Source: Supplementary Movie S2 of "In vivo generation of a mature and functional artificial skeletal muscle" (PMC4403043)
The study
The authors embed mesoangioblasts (vessel-associated muscle progenitor cells) from adult C57 mice in PEG-fibrinogen (PF), a light-cured hydrogel, and test whether the combination can be used to build skeletal muscle, first in culture and then in mice.

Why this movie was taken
It is part of the description of the cells in 3D culture, before any implantation. The supplement's legend says mouse mesoangioblasts were cultured for 15 days in a mould of 8 mg/ml PF; the main text numbers the movies differently, so the culture age is not certain (the other possibility is about 5 days). For the in vitro work the cells were set in cylindrical plugs (0.5 cm high, 0.2 cm diameter), kept 24 h in growth medium, then moved to serum-depleted differentiation medium. Single greyscale transmitted-light view; no fluorescent marker or colour code is visible. No label, clock or scale bar is visible in the frames seen; frame interval and magnification are not stated.

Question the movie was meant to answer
Is there any movement in the cells or the gel at this stage of culture, and if so, where, how regular is it, and how far does it extend?

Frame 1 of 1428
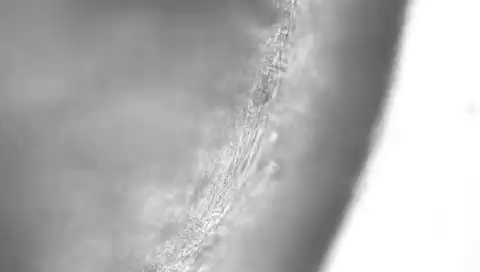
Mesoangioblasts, muscle progenitors from the vessel wall, are being grown inside a plug of PEG-fibrinogen, whose fibrinogen gives them sites to adhere to and to cleave with proteases as they spread, while the PEG crosslinks set the stiffness. In other work, withdrawing serum drives such cells out of the cycle and into fusion as multinucleated myotubes, which, once they have sarcomeres and excitable membranes coupled to calcium release, can twitch spontaneously and pull on the matrix. The movie asks whether this culture has reached that stage, and whether any force stays local or carries through the gel.

At this moment the cells near the plug's margin have organised into a dense band of long, thin, closely packed profiles, mostly running parallel to the curved gel edge. That suggests elongated, probably fused cells following tension or the boundary, perhaps favoured by better oxygen and nutrient supply near the surface. A few rounder, bright bodies lie just outside the band and could be unspread or dying cells. The deeper gel is out of focus, so its apparent emptiness says little about cell density there. Without markers, fusion and striation cannot be confirmed, and one still frame cannot show whether anything contracts.

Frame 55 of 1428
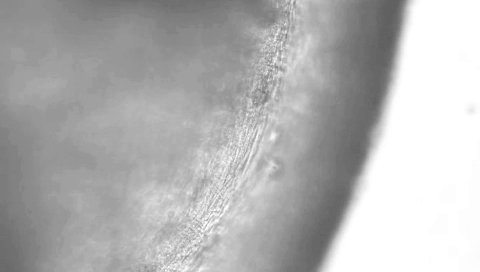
The culture is already contracting, and in two different ways. Near frame 40 the middle of the cell band jerks toward the plug's interior and is back at rest three frames later, while the visible ends of the band move less than half as far and the plug's margin hardly moves. The band bows outward, so shortening along its length would pull its middle inward, which makes this probably a twitch of the band's own cells, although no single cell is seen to shorten.

Near frame 52 the whole visible gel jerks the other way. The band, the two rounded bodies beside it and the margin all move outward, the margin by about 1% of the field's width and nearly twice as far as the band. By frame 55 everything has recoiled, very slightly past its resting place, as an elastic PEG-fibrinogen network would. The band moves here against the direction of its own pull, so this stronger force probably comes from cells elsewhere in the plug. The finer parallel texture now visible in the band is sharper image encoding, not new growth or striation.

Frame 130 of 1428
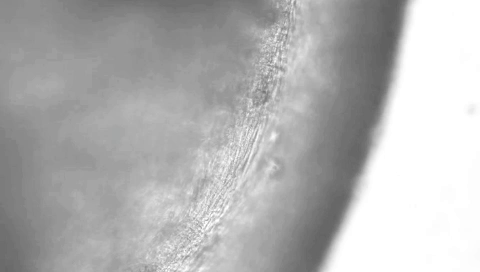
The gel as a whole is quiet, but the cell band twitches within it. Near frame 121 the middle of the band jerks toward the plug's interior and is back three frames later. The visible ends of the band and the rounded bodies follow less than half as far, and the margin stays put. A weaker shift in the same direction near frame 106 is probably a smaller twitch of the same cells. The pull repeats the place and direction of the one near frame 40, so the same stretch of the band, presumably fused cells shortening together, is probably firing again.

The strain fades over a short distance, so a contraction this small is absorbed by the surrounding PEG-fibrinogen before it reaches the free edge. Between twitches the band, bodies and margin hold the same resting positions, which argues against contracture or progressive compaction of the gel over this stretch. Calcium and membrane activity are not reported here.

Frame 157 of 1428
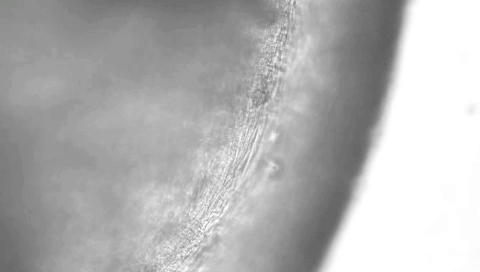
The culture is twitching strongly: the gel and its embedded cells twice jerk outward and spring back. Near frames 133 to 136, and again near frame 154, the band, the rounded bodies and the plug's margin shift together toward the outside and slide along the band. They are back by frames 139 and 157, each time recoiling briefly a little past the resting position. The margin moves about 1.6 times as far as the bodies, and the speck in the surrounding medium stays put, which favours movement of the plug over a bump of the stage.

The likely source is myotubes firing spontaneously, releasing calcium and shortening, with the elastic PEG-fibrinogen returning them to rest length. The band is carried outward, against the inward pull seen when it twitches alone, so it is probably a passenger here and the force comes from cells elsewhere. Outward movement may be bulging of a nearly incompressible gel as cells shorten outside the field. Force reaches the free edge. Two events about 20 frames apart only hint at rhythm.

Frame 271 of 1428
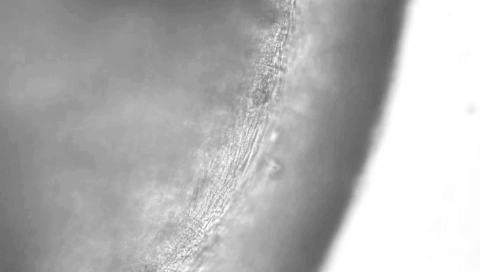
The strong outward jerks pause, but the cell band keeps twitching on its own. Near frames 184 and 235 the middle of the band snaps toward the plug's interior and relaxes within three frames, while the margin stays at rest and the rounded bodies barely follow. These pulls match the earlier local ones in place, direction and size, so the same group of band cells, probably myotubes, is still being excited, releasing calcium and relaxing.

The pause in the large events therefore does not mean that the culture is silent. It suggests that at least two contractile sources act in this plug, one inside the visible band and a stronger one elsewhere, and that they need not fire together. The resting positions of the band, bodies and margin are unchanged after the two strong twitches, so those left no visible lasting stretch, detachment or compaction, which fits an elastic PEG-fibrinogen network.

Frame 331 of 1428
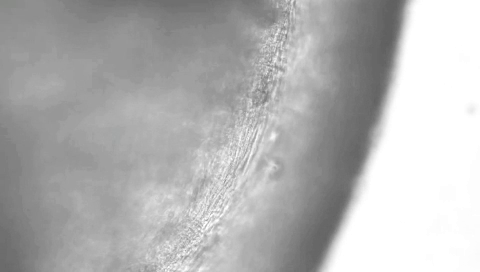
The strong twitches return three times: near frames 274, 310 and 328 the cells and gel jerk outward together and recoil within three to six frames. Between the first two, near frame 292, the band also twitches alone, its middle pulling toward the interior with the margin still. The large events again carry the band outward with the rounded bodies, and the margin moves about 1.6 to 1.9 times as far as the bodies, while the speck in the medium stays put.

The three do not load the gel in quite the same direction. Near frame 274 the bodies move almost straight outward, near frame 310 they also slide clearly along the band, as in the pair near frames 133 and 154, and near frame 328 they lie in between. Different groups of myotubes, or the same ones recruited in different proportions, may therefore be pulling. The gaps, about 36 and 18 frames, are unequal, so the firing looks clustered rather than steady. Full return to rest points to brief activation and relaxation in an elastic matrix.

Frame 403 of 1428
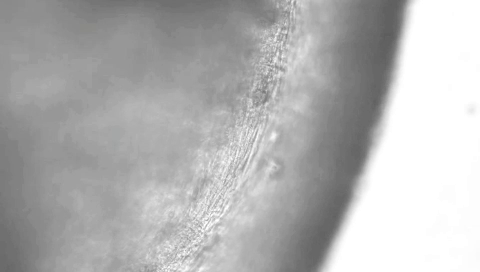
The plug makes no strong jerk over this stretch, while the cell band twitches by itself near frames 361 and 397. Each time its middle pulls toward the interior and is back within three frames, with the margin unmoved and the rounded bodies following only faintly. The band's own contractile cells, probably myotubes, therefore go on firing while the stronger source is silent.

The force of these local twitches dies out within the gel, which suggests that only a small group of cells shortens or that the PEG-fibrinogen around them is stiff compared with their pull. The large twitches near frames 274, 310 and 328 came as a cluster and have now been followed by more than 70 frames without another, which fits intermittent bursts better than a steady beat. The gel shows no delayed creep or cumulative stretch after that cluster, and the elongated cells show no detachment or steady shortening.

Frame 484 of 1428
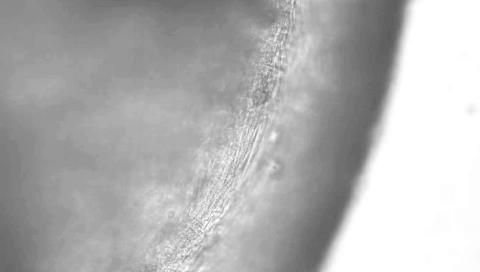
The plug jerks outward again near frame 412, and the cell band twitches alone near frames 430 and 463. The strong twitch is caught rising: the gel is part way out at frame 409, near its full excursion at 412 and back by 415. The rounded bodies move almost straight outward, as in the twitch near frame 274, and the margin moves about 1.7 times as far, while the speck in the medium stays put. The rise and fall within about nine frames fit myotubes being activated and relaxing, with the PEG-fibrinogen springing back.

The local twitches again draw the middle of the band inward with the margin at rest. Those near frames 397, 430 and 463 fall about 33 frames apart, and the band's rhythm appears undisturbed by the strong twitch in between. That is the first sign of regularity here, and it belongs to the band rather than to the whole plug. It suggests that the two sources are excited separately, although only mechanical movement is seen.

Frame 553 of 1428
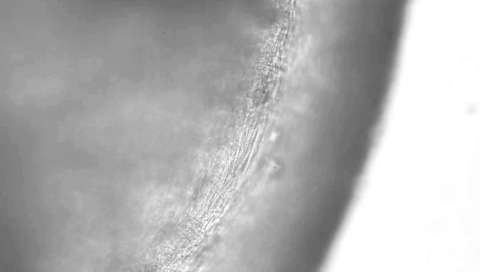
Both kinds of contraction are present here. Near frames 487 to 490 the whole visible gel jerks outward and is back by frame 493, with the rounded bodies first sliding clearly along the band and then lying more nearly straight outward. Near frames 499 and 535 the band twitches alone, its middle pulling toward the interior while the margin stays at rest.

The band's own twitches now form a short run, near frames 397, 430, 463, 499 and 535, at steady gaps of 33 to 36 frames. Such a train suggests a group of myotubes depolarising repeatedly to threshold without any nerve. The strong twitches follow another timing, with about 78 frames since the one near frame 409, and do not reset the band's run. The sources therefore seem at least partly independent, although they share one gel. The recoil of the margin to its old position again shows no lasting strain in the PEG-fibrinogen.

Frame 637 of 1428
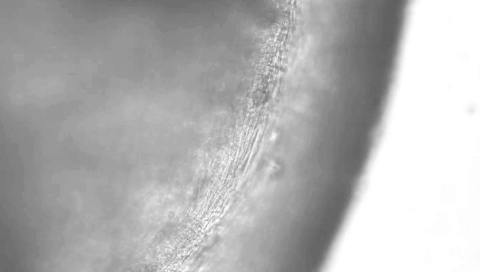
The plug contracts and, for the first time, stays contracted. At frame 556 the gel jumps outward with a clear slide along the band. It then eases to about two thirds of that excursion, directed more nearly straight outward, and holds there through frame 571 before recoiling fully by frame 574. The band, the rounded bodies and the margin are all held displaced together, and the speck in the medium stays put.

A hold of at least 15 frames, when most strong twitches last six frames or less, is what repeated firing would produce if twitches fuse into a brief tetanus-like contraction, with calcium staying high until the cells relax. A single unusually long calcium release could look the same, and neither is reported here. The fall in size and turn in direction after the first moment suggest that some cells relaxed while others held. The gel rests from frame 577 to 637 and keeps its old shape, so even this longer load left no visible stretch. No local band twitch is seen during that rest, so the run at 33 to 36 frames has lapsed.

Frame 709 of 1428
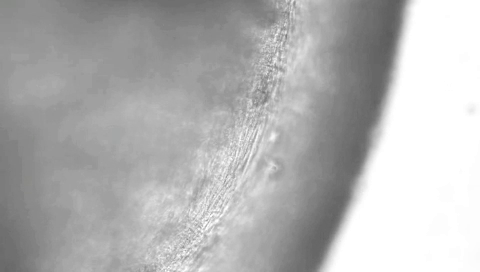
The culture gives three smaller twitches, near frames 640, 697 and 706, each carrying the cells and gel outward and recoiling within three frames. The last two come only about nine frames apart with full rest between them, so the contractile cells relaxed and could fire again quickly. The rounded bodies move nearly straight outward with little slide along the band, and the margin moves about 1.7 to 2 times as far as they do. The speck in the medium stays put. The excursion is about two thirds to three quarters of the largest earlier ones, probably because fewer myotubes joined in, although a peak could fall between the moments compared.

The margin moves outward along its whole visible length rather than dimpling at one point, so the force reaches across at least this part of the plug. The larger movement at the edge could mean that the outer gel is stretched or bulges, but slight rocking of the plug could look similar. The band does not twitch on its own here.

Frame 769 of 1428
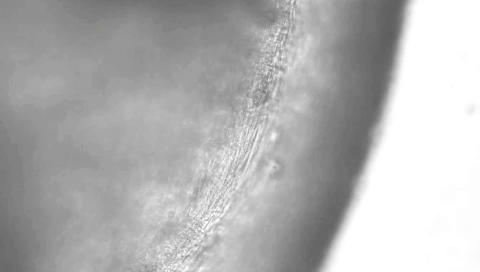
The culture is at rest through this stretch, with neither a strong outward twitch nor a clear local twitch of the band after the pair near frames 697 and 706. The elongated cells, the two rounded bodies beside them and the plug's margin all hold their resting positions, so the PEG-fibrinogen shows no delayed creep or residual strain after recoiling.

The moments compared are only three frames apart, so this is a true pause of about 60 frames rather than a gap in observation. Pauses of this length have already separated earlier strong twitches, and close pairs have interrupted them, so irregular or clustered excitation remains the better description of the whole-plug events. The band's own twitches have also been absent since the one near frame 535, so its cells appear quiescent and not merely masked by larger movements. If myotubes are the source, they are probably relaxed, with their membranes below threshold, but neither voltage nor calcium is measured here.

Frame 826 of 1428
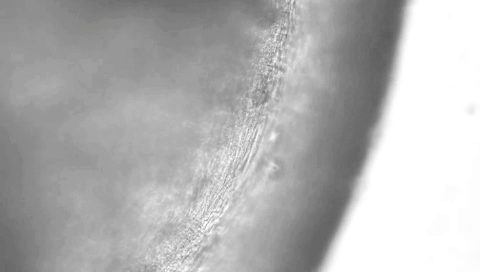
The plug resumes twitching, weakly and then strongly. Near frames 772 and 784 the cells and gel move nearly straight outward by a little over half the largest excursions, and each is back within three frames. Near frame 823 a full-sized jerk follows, with the rounded bodies sliding clearly along the band as well as outward, and by frame 826 the gel has recoiled slightly past rest. The margin moves 1.6 to 1.7 times as far as the bodies each time, and the speck in the medium stays put.

The small events and the large one therefore differ in direction as well as size. That would fit two groups of myotubes, one pulling the gel straight outward and another adding the slide, with stronger twitches when the second joins. It is not a fixed rule, because some earlier straight outward twitches, such as that near frame 412, were also large. The gaps of about 66, 12 and 39 frames since frame 706 are unequal, which again argues against a steady whole-plug beat. The band still does not twitch alone.

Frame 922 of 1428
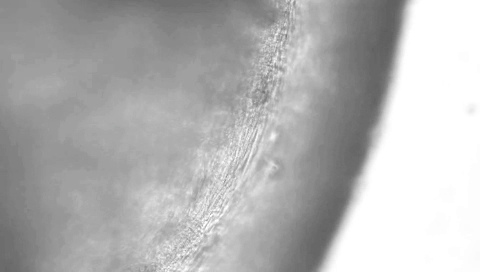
The plug twitches strongly twice: near frames 889 to 892, and again near frame 919, the cells and gel are displaced outward and then recoil. The first is back by frame 895 and moves the rounded bodies mainly outward. The second is back by frame 922 and slides them clearly along the band as well. The band's elongated profiles are carried along both times, and the margin moves 1.6 to 1.9 times as far as the bodies, while the speck in the medium stays put.

The preceding rest of about 60 frames was therefore a pause. Spontaneously excited myotubes, probably cycling calcium, still load the gel, and the PEG-fibrinogen still recoils without residual strain. The two directions suggest that the active cells, or their timing within a twitch, vary from event to event. The gaps of about 66 and 30 frames repeat the mixed pattern of long pauses and closer pairs. The band still shows no twitch of its own, so whatever drives these jerks does not need the band's local source to fire.

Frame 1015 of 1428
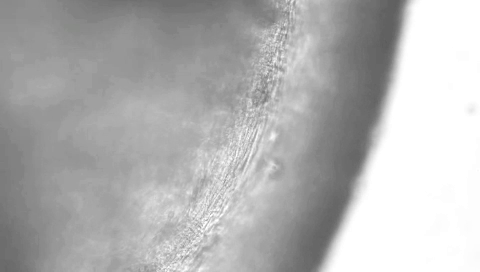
The plug rests for about 90 frames and then jerks once more, near frame 1012. The cells, the rounded bodies and the margin shift outward together with a clear slide along the band, and by frame 1015 the gel has recoiled slightly past its resting place. Size and direction match the twitch near frame 919 almost exactly, so the same group of contractile cells, probably myotubes, is likely to have fired again along the same path.

Such a repeat shows that the response is stereotyped even though its timing is not: 93 frames separate these two, when earlier gaps ranged from 9 to 120. A source whose size is constant but whose intervals vary fits cells that respond fully whenever their membranes reach threshold, but reach it irregularly. Between the twitches the band, bodies and margin hold their resting positions, so the long pause brings no contracture or compaction. The band's local twitches remain absent or too weak to be sure of.

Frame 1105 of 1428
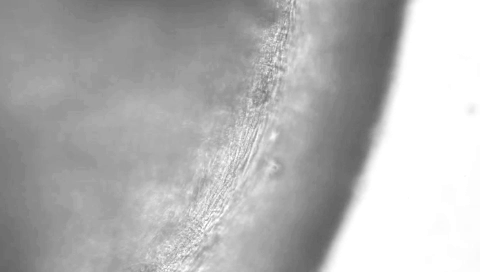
The plug makes no strong jerk here, but near frame 1090 the cell band twitches on its own again. Its middle pulls toward the interior and is back within three frames, while the visible ends follow less than half as far and the margin barely moves. The place, direction and size match the local twitches seen up to frame 535, and none that strong has appeared in the roughly 550 frames between.

The band's contractile cells were therefore silent rather than lost. Damaged or detached myotubes would be unlikely to return with the same pull, so a long lapse in spontaneous excitation is the simpler reading, although brief twitches falling between the moments compared could have shortened it. Strong twitches of the plug continued during that silence, which further separates the two sources. Apart from this event the elongated cells, the rounded bodies and the margin hold their resting positions, and the PEG-fibrinogen shows no creep or compaction.

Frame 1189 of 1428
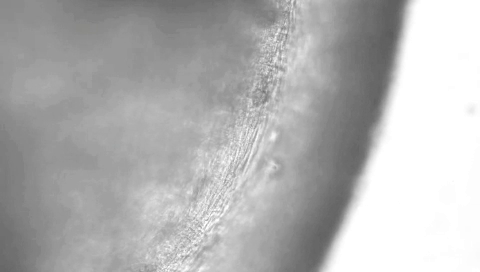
The cell band breaks into a quick, regular run of its own: near frames 1120, 1135, 1150 and 1165 its middle pulls toward the interior and relaxes within three frames each time, while the margin stays at rest. The even 15-frame spacing is about twice as fast as the run between frames 397 and 535, and the four pulls are nearly equal in size. Repetitive firing of the same group of myotubes, each calcium release followed by full relaxation, would explain it. At the next expected moment, near frame 1180, there is at most a weak shift, so the run seems to end.

Before it, near frame 1108, the whole gel gives a weaker jerk in which the rounded bodies slide along the band more than they move outward, and the margin moves about half as far as in the largest twitches. This most oblique pull suggests that only part of the stronger source fired, although a peak may have fallen between the moments compared. Regular firing thus occurs in this culture, but locally and in bouts.

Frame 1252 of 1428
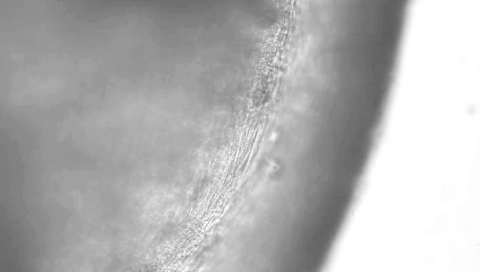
The plug makes a full-sized contraction near frames 1192 to 1195, is part way back at 1198 and is at rest by 1201. The cells and gel are held outward for several frames, longer than in most strong twitches but shorter than the hold near frames 556 to 571. The rounded bodies move nearly straight outward, the margin moves 1.6 to 1.7 times as far, and the speck in the medium stays put.

The slower course suggests either two quick excitations running together or a group of myotubes that did not relax at once, with calcium presumably staying raised a little longer. The direction does not change during the hold, unlike the longer one, so probably the same cells kept pulling throughout. The 84 frames since the weaker jerk near frame 1108 is within the usual range of pauses. The gel then rests to frame 1252 apart from a faint inward shift of the band near frame 1246, which may be a weak twitch of its own cells. The PEG-fibrinogen recoils without visible residual strain.

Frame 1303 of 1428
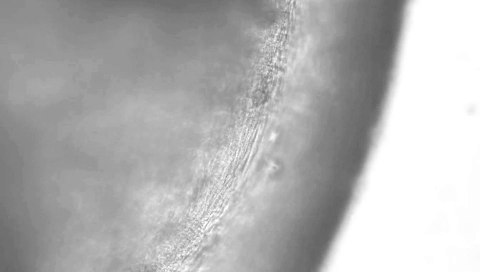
The plug jerks outward twice here, near frames 1255 and 1297, and between them, near frame 1282, the band twitches alone. The first strong event moves the rounded bodies almost straight outward and is over within three frames. The second adds a clear slide along the band and is still relaxing at frame 1300. They are almost equal in size, and the margin moves about 1.6 to 1.75 times as far as the bodies.

The two outward paths therefore alternate within about 40 frames without any change in the resting shape. That favours different sets of cells, or different timing within the set, over a slow change in the gel's stiffness or anchorage. The local twitch again draws the middle of the band inward with the margin at rest, so the band's own myotubes, if that is what they are, remain active alongside the stronger source. Rest between the events is complete, so there is no contracture, and the PEG-fibrinogen shows no creep.

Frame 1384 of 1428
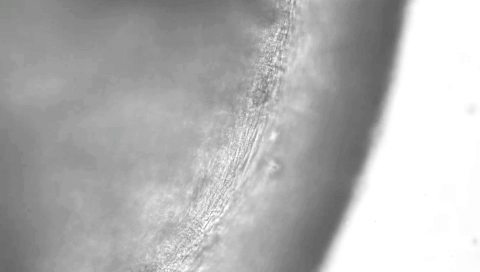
The plug makes no strong jerk over this stretch, while the cell band twitches by itself near frame 1366 and, more weakly, near frame 1339. Each time its middle draws toward the interior and is back within three frames, with the margin almost still. The band's contractile cells, probably myotubes, are therefore still being excited while the stronger source rests. The smaller pull near frame 1339 could mean that fewer cells fired or that the peak fell between the moments compared.

The last strong twitch was near frame 1297, so this pause is of ordinary length and gives no hint that firing is failing. A particle drifts slowly through the medium meanwhile without any matching shift of the plug, so this gentle fluid movement is not enough to displace the gel. Between the local twitches the elongated cells, the rounded bodies and the margin hold their resting positions, so the cells show no lasting contracture and the PEG-fibrinogen no creep.

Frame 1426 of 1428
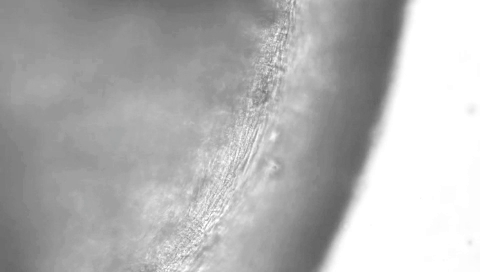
The plug twitches once more after an ordinary pause: near frames 1387 to 1390 the cells and gel are displaced outward, and they are back at rest by frame 1393 and still there at frame 1426. The rounded bodies first slide clearly along the band as they move outward, then lie more nearly straight outward, and the margin moves about 1.6 to 1.7 times as far as they do, while the out-of-focus speck in the medium stays put. The same sequence was seen near frames 487 to 490. This suggests that one set of cells relaxes before another, or that the gel swings as the pull decays.

About 90 frames separate this twitch from the one near frame 1297, so firing has not slowed. The source is probably myotubes releasing and resequestering calcium.

Across the movie, strong contractions of the whole visible gel recur irregularly and reach the free edge, while smaller contractions stay inside the band and come partly in regular bouts. The PEG-fibrinogen recoils without visible lasting strain. The cells behind the strong events, and whether the plug deforms or partly rocks, remain unresolved.

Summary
Mesoangioblasts in this PEG-fibrinogen plug have formed a dense band of long, aligned cells running parallel to the gel's edge, and the culture contracts in two ways. Strong twitches jerk the whole visible gel outward. There are 23, beginning near frames 52, 133, 154, 274, 310, 328, 409, 487, 556, 640, 697, 706, 772, 784, 823, 889, 919, 1012, 1108, 1192, 1255, 1297 and 1387. Most last six frames or less, but the one at frame 556 is held for at least 15. Smaller twitches stay inside the band. In 19 clear ones, between frames 40 and 535 and again between 1090 and 1366, the middle of the band pulls toward the plug's interior while the margin hardly moves.

The probable source is fused myotubes that fire spontaneously, release calcium, shorten and relax. In earlier work mesoangioblasts in this gel formed myosin-positive, spontaneously contracting fibres (PMC3579757). Here fusion, striation, calcium and shortening of single cells were not shown. Resting positions stay essentially the same from start to end, so there is no visible contracture, creep, detachment or progressive compaction.

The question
Movement is clear. The strong twitches extend from the gel inside the band, through the band and the rounded bodies, to the margin along its whole visible length, where the excursion reaches about 1% of the field's width. The local ones fade out within the surrounding gel. Motion beyond this field is unknown.

The strong twitches recur throughout but are not regular: the gaps run from 9 to 120 frames and average about 61. The band's twitches are more regular in bouts, every 33 to 36 frames from frame 397 to 535 and every 15 frames from frame 1120 to 1165, with none as strong seen between. Twitches shorter than three frames could be missed, and the unknown frame interval prevents a rate. The still speck argues against stage movement only if it lies in the sample.

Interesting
The band moves inward when it twitches alone but outward in the strong events, so it is probably a passenger in those. The margin moves about 1.6 to 2 times as far as the rounded bodies. Contraction outside the field may bulge or rock the plug. I am confident of the directions, less so of the cause. Whole-plug imaging with embedded beads at several depths would separate strain from rocking.

The strong twitches fall roughly into two directions, straight outward or outward with a slide along the band, and in some the first gives way from the second. Two contractile groups that fire together or apart could explain this, but so could a swing of the gel as one pull decays. Cultured myotubes can fire in synchrony without nerves (PMC5095645, PMC6190753), so groups acting as units are plausible. Fast calcium imaging with displacement tracking, and then blocking electrical coupling, would test it.

The band's twitches stop for about 550 frames and return unchanged while the strong ones continue. The cells there probably lapsed below threshold rather than being damaged, and the two sources seem separately excited. Recording membrane voltage in the band, or stimulating it during the silence, would show whether it stays excitable.

